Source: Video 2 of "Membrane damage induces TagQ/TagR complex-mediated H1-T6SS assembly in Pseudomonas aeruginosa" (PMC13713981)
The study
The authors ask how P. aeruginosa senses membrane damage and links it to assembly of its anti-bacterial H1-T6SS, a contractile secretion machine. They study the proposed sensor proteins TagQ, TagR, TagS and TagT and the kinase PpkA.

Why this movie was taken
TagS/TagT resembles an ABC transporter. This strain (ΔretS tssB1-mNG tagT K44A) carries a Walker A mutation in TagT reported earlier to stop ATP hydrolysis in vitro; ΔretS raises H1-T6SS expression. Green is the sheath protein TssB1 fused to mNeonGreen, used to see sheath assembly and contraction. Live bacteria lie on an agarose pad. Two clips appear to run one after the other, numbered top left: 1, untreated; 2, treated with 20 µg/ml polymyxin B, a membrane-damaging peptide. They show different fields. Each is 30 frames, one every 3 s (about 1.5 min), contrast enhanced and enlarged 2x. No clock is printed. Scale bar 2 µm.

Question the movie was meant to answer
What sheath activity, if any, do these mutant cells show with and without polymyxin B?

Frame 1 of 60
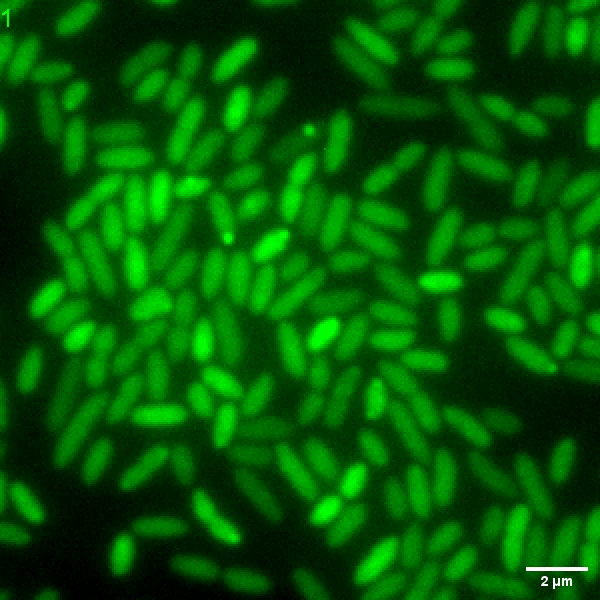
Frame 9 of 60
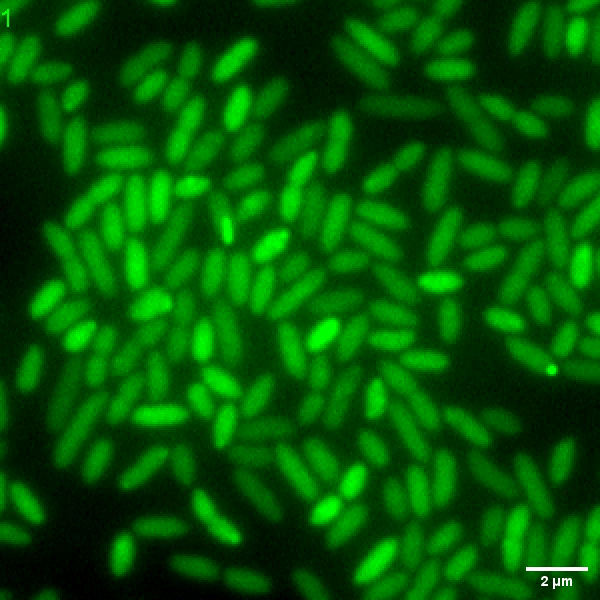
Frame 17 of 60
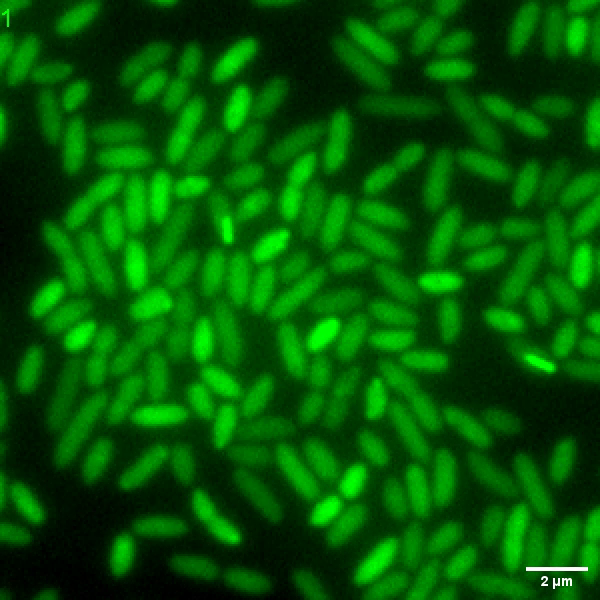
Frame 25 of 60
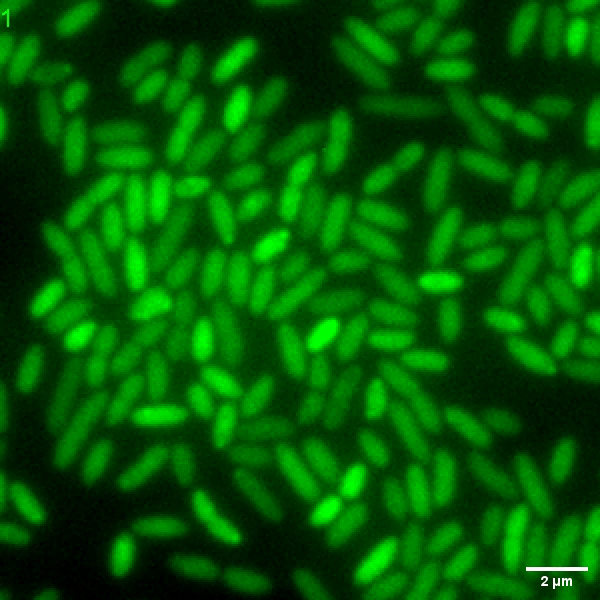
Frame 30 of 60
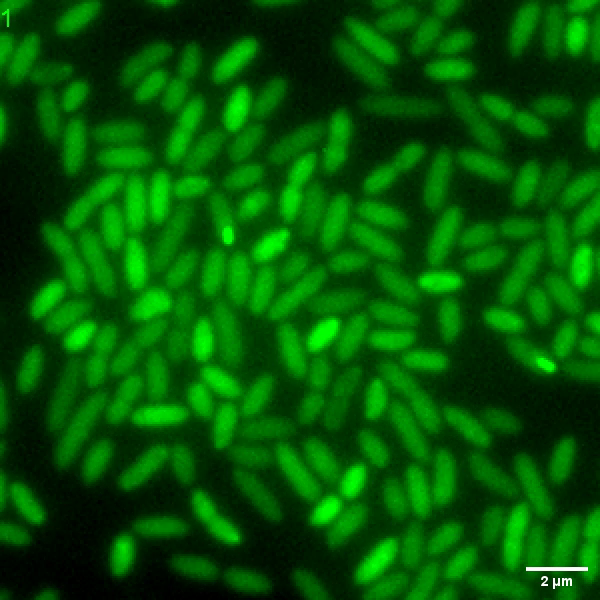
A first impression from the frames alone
Sheaths run along the cell from a pole when untreated, but often across the cell width under polymyxin B. Seen: the two repeatedly firing untreated rods build sheaths that start at a pole and extend roughly along the cell axis (frames 9, 17, 27). Under polymyxin B, three active rods hold sheaths lying across their width (frames 31-33, 33-38 and 54-60). Known: P. aeruginosa can place its H1-T6SS at a site of envelope insult. Inference: the peptide may move assembly from a habitual polar site to dispersed local damage, so placement could respond even though the number of active cells barely does. The notes scored how many cells were active and did not compare where or in which direction they built. The sample is only a few cells and one field per condition.

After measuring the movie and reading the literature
No sign polymyxin B turns sheaths sideways
The contrast rests on two untreated cells; a third untreated cell builds across its width, and in companion movies of related strains sheaths lie across the cell about as often without polymyxin B (23 of 35 sites) as with it (27 of 45), although the mutant itself has too few cells to settle the matter.

The tests that would settle this cannot be run here: more fields of the tagT K44A mutant, and sheath start sites against a marker of membrane damage. What follows uses eight active mutant cells and companion movies of strains with intact TagT.

The first reader saw lengthwise sheaths in untreated mutant cells and crosswise ones under polymyxin B. The cells chosen are described fairly. Two untreated rods fire repeatedly from one pole, with extended sheaths within about 13° of the cell axis. Under polymyxin B, two rods hold oblique-to-transverse sheaths near a pole (47-64°), and one holds a sheath across from the side wall whose angle is poorly defined.

The contrast weakens once every active cell is counted. The brightest blinking focus of the untreated clip belongs to a third rod, whose sheath lies 53-65° from its axis. A fourth treated rod builds obliquely from near a pole, and a fifth gives only a round spot. One of three untreated cells is therefore transverse. Even calling all five treated cells transverse gives p=0.11. The mutant still trends the reader's way, without enough cells to judge.

In the companion movies, 23 of 35 untreated and 27 of 45 treated sheaths lie at 45° or more to the cell axis. Most of the untreated ones come from one TagQ-tag clip; without it the count is 5 of 10. Comparing within strain, the angle shows no shift (p=0.82), although the parental pair, 0 of 2 against 10 of 19, goes the claimed way. An earlier version of this count contained false lengthwise objects among treated cells and wrongly suggested the opposite trend.

One result partly favours the reader. Sites first seen toward the poles were fewer with polymyxin B in all three strain pairs, at one cut-off (p=0.048). Other cut-offs and the continuous position show no difference (p=0.29-1.0), so this is a weak lead.

Crosswise sheaths are ordinary: fully extended P. aeruginosa sheaths have been described as spanning the cell width (PMC6657622). Sheaths also aim at mechanical damage (PMC11881912) and at attacking sister cells without drug (PMC11323562). A geometric account, in which the start site sets the direction and cell width limits length, is inference; its length-angle support is weak (p=0.09).

The paper counts firing events and reports no polymyxin response in this mutant. Its main figures could not be viewed. The contrast is best explained by which few cells were chosen.

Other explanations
1. Polymyxin B moves assembly off the poles (about 10%). For: fewer polar first-seen positions in 3 of 3 pairs at one cut-off (p=0.048); K44A and parental angle trends. Against: depends on the cut-off; continuous position p=0.40; angle p=0.82; T1, T2 and T4 start at or near a pole. Damage sites were not imaged.

2. A change in K44A only (about 3%). For: cannot be excluded with 3 and 5 cells. Against: C is untreated and transverse; p is at best 0.11; the paper detects no polymyxin response in this strain.

3. Measurement (contributes, not the whole story). Contracted sheaths are nearly round, so T3, T5 and part of T1 carry weak angles. It does not explain the clear axial sheaths of A and B.

4. Handling: for treatment measurements cells were not pre-incubated and only the first video was used, while other samples sat 10 min. This could alter contacts and placement; not testable here.

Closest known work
Nearest: PMC6657622 (opened, passages): a fully elongated P. aeruginosa TssB sheath spans the entire cell width; lengthwise growth in a tssE mutant is not limited by cell width. Same: across-the-cell sheaths are ordinary. Differs: no comparison with and without polymyxin B in the passages read.
PMC11881912 (opened, passages): AFM-tip and PMBN damage trigger H1-T6SS; 78.6% of tip-triggered assemblies point out of plane, toward the tip. Same: damage site sets direction. Differs: no in-plane angle to the cell axis.
PMC11323562 (opened, passages): untreated ΔretS sister cells assemble toward their attacker. Same: repeated untreated firing at one place. Differs: no axis angle.
PMC9251886 not available.
Left as new: nothing shown. Only the untested possibility of fewer polar starts under polymyxin B.

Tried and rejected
- My earlier pooled count (27/53 treated, trend opposite to the claim, Mann-Whitney p=0.02) is withdrawn: tiles showed 8 treated objects that were whole cells or cell-plus-spot, all scored as axial (3 TagR, 5 TagQ). Removed, it is 27/45 and the opposite trend is gone. Removal was by eye and not blind.
- Stricter aspect cuts before cleaning gave untreated 16/27 and 8/18, treated 8/26 and 4/16; these carry the same false axial objects and are not used.
- The pooled start-position test (p=0.47) mixed strains and is replaced by the within-pair test.
- Untreated TagQ sites placed beyond the cell end were segmentation errors and were dropped for position.
- A first focus detector picked up whole bright cells.
- 'Start' is first detection; many sites were already lit in the first frame.
- EDTA, PMBN, melittin and the fading TurboID clip were not compared.

